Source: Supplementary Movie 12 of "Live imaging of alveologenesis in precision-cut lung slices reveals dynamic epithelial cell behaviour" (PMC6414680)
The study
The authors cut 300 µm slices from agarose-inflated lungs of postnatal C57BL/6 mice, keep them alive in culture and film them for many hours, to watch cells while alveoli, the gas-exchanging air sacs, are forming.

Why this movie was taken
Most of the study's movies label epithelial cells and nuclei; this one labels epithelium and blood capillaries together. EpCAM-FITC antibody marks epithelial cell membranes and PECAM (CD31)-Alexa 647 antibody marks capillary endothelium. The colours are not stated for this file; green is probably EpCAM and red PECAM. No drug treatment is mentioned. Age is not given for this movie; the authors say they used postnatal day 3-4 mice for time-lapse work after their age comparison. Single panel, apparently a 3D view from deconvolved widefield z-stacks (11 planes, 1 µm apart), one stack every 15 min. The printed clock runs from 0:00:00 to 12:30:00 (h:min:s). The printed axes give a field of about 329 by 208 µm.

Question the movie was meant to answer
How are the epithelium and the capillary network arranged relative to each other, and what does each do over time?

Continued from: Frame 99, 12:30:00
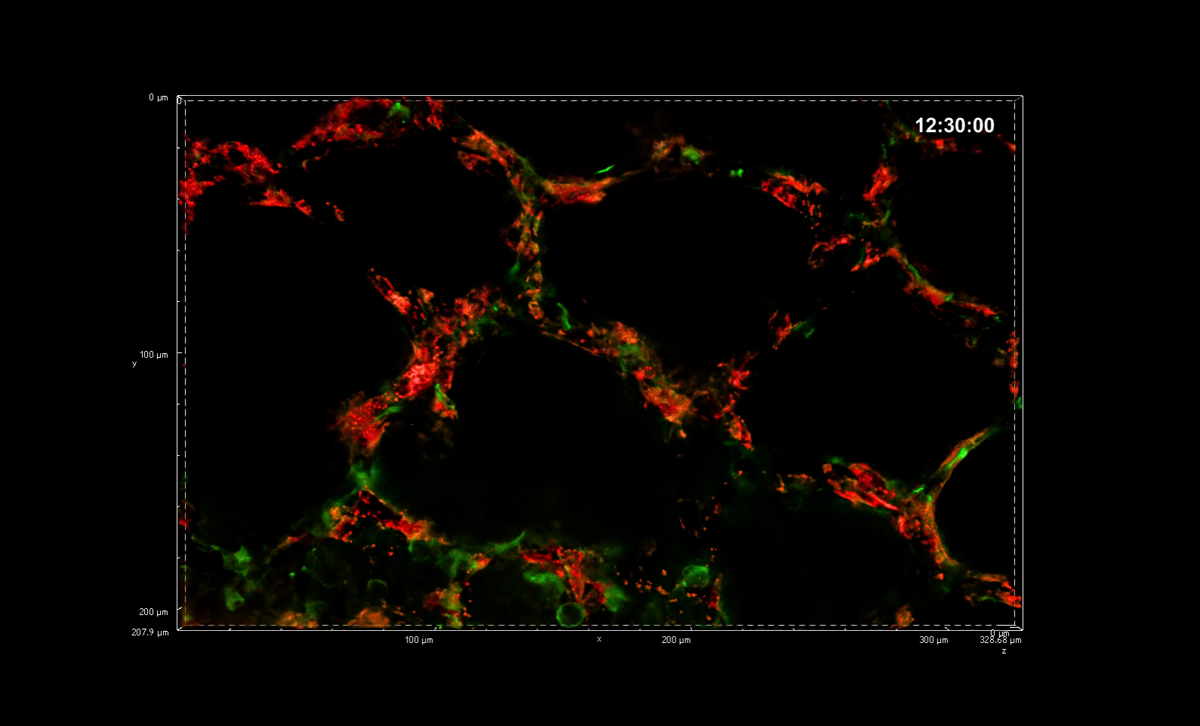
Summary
Early postnatal lung septa carry capillaries beneath epithelium that lines the airspaces. Classically, ingrowing ridges subdivide these spaces; later live imaging favours epithelial outgrowth through mesenchymal rings (PMC11949025). Here, assuming the probable marker assignment, PECAM initially traces a nearly continuous endothelial meshwork in thicker septa and dotted lines in some thin ones, while EpCAM outlines scattered rounded cells, probably type 2, beside it.

Over 12.5 hours the main septal framework largely holds, and most traceable EpCAM cells keep their places. One EpCAM cell between the left PECAM patches turns from round to angular and extends a thin process along the airspace face from 1:45 to about 3:45; its body then fades, leaving a streak. EpCAM on the stub joins into a streak of about 14 µm by 7:00. EpCAM signal overall more than triples by 6:15, then declines moderately after 8:00. PECAM changes repeatedly: a strand beside the central airspace breaks up by 1:45, another forms by 4:00 and is nearly gone by 6:15, and a thick band fills in by 7:15. Dots in the septum between the left and upper airspaces come and go, narrowing its gap to 9 µm at 11:15 for one time point. PECAM area falls by about a quarter in the right half of the field and barely in the left. The stub never lengthens, and no new septum divides the central airspace.

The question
The movie answers partly. Arrangement is the clearer part: at 0:00 and 3:15, EpCAM cells sit singly or in clusters against the PECAM network, often at septal junctions. Thin type 1 cells are mostly not resolved, so full epithelial coverage cannot be judged.

Behaviour is less certain. Many EpCAM cells stay beside the same walls while some change shape and at least one appears to extend; PECAM gains and loses short segments. This suggests local endothelial remodelling beside a mostly stationary epithelium that can spread. The roughly 10 µm depth and surface antibodies prevent separating remodelling from tilt or label redistribution. Neither sprouting nor septation is shown.

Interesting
1. PECAM is lost gradually from the right-hand septa, by 9:30 and further by 12:30, while the left keeps its area. Even bleaching would not spare one side, so tilt or regional capillary change is likelier. Genetically labelled endothelium in similar slices stays connected while rearranging (PMC11949025), so PECAM gaps need not mean broken capillaries. The loss is fairly sure; the cause is not. Compare a genetic endothelial membrane reporter with slices fixed and freshly stained at each time, plus a viability dye.

2. The EpCAM cell between the left dense patches is round at 0:00, angular with a thin process at 3:15, an outline above a streak at 4:45, and a streak from 6:15 to 12:30. Spreading toward a type 1-like shape is possible, but loss of the body in depth beside a separate thin cell is also plausible. Confidence in the extension is moderate, in its meaning low. Deeper confocal stacks with sparse membrane labelling would measure volume and shape; type 1 and type 2 markers would test identity.

3. EpCAM rings condense and reopen: one beneath the tapering right-hand wall condenses at 1:45, is a ring at 6:15 and nearly gone at 12:30; one in the thin septum on the right of the central airspace condenses by 5:45 and reopens by 8:45. Reversible contraction or tilting could explain this; I favour tilting weakly. Faster, deeper imaging with and without a myosin inhibitor would distinguish them.

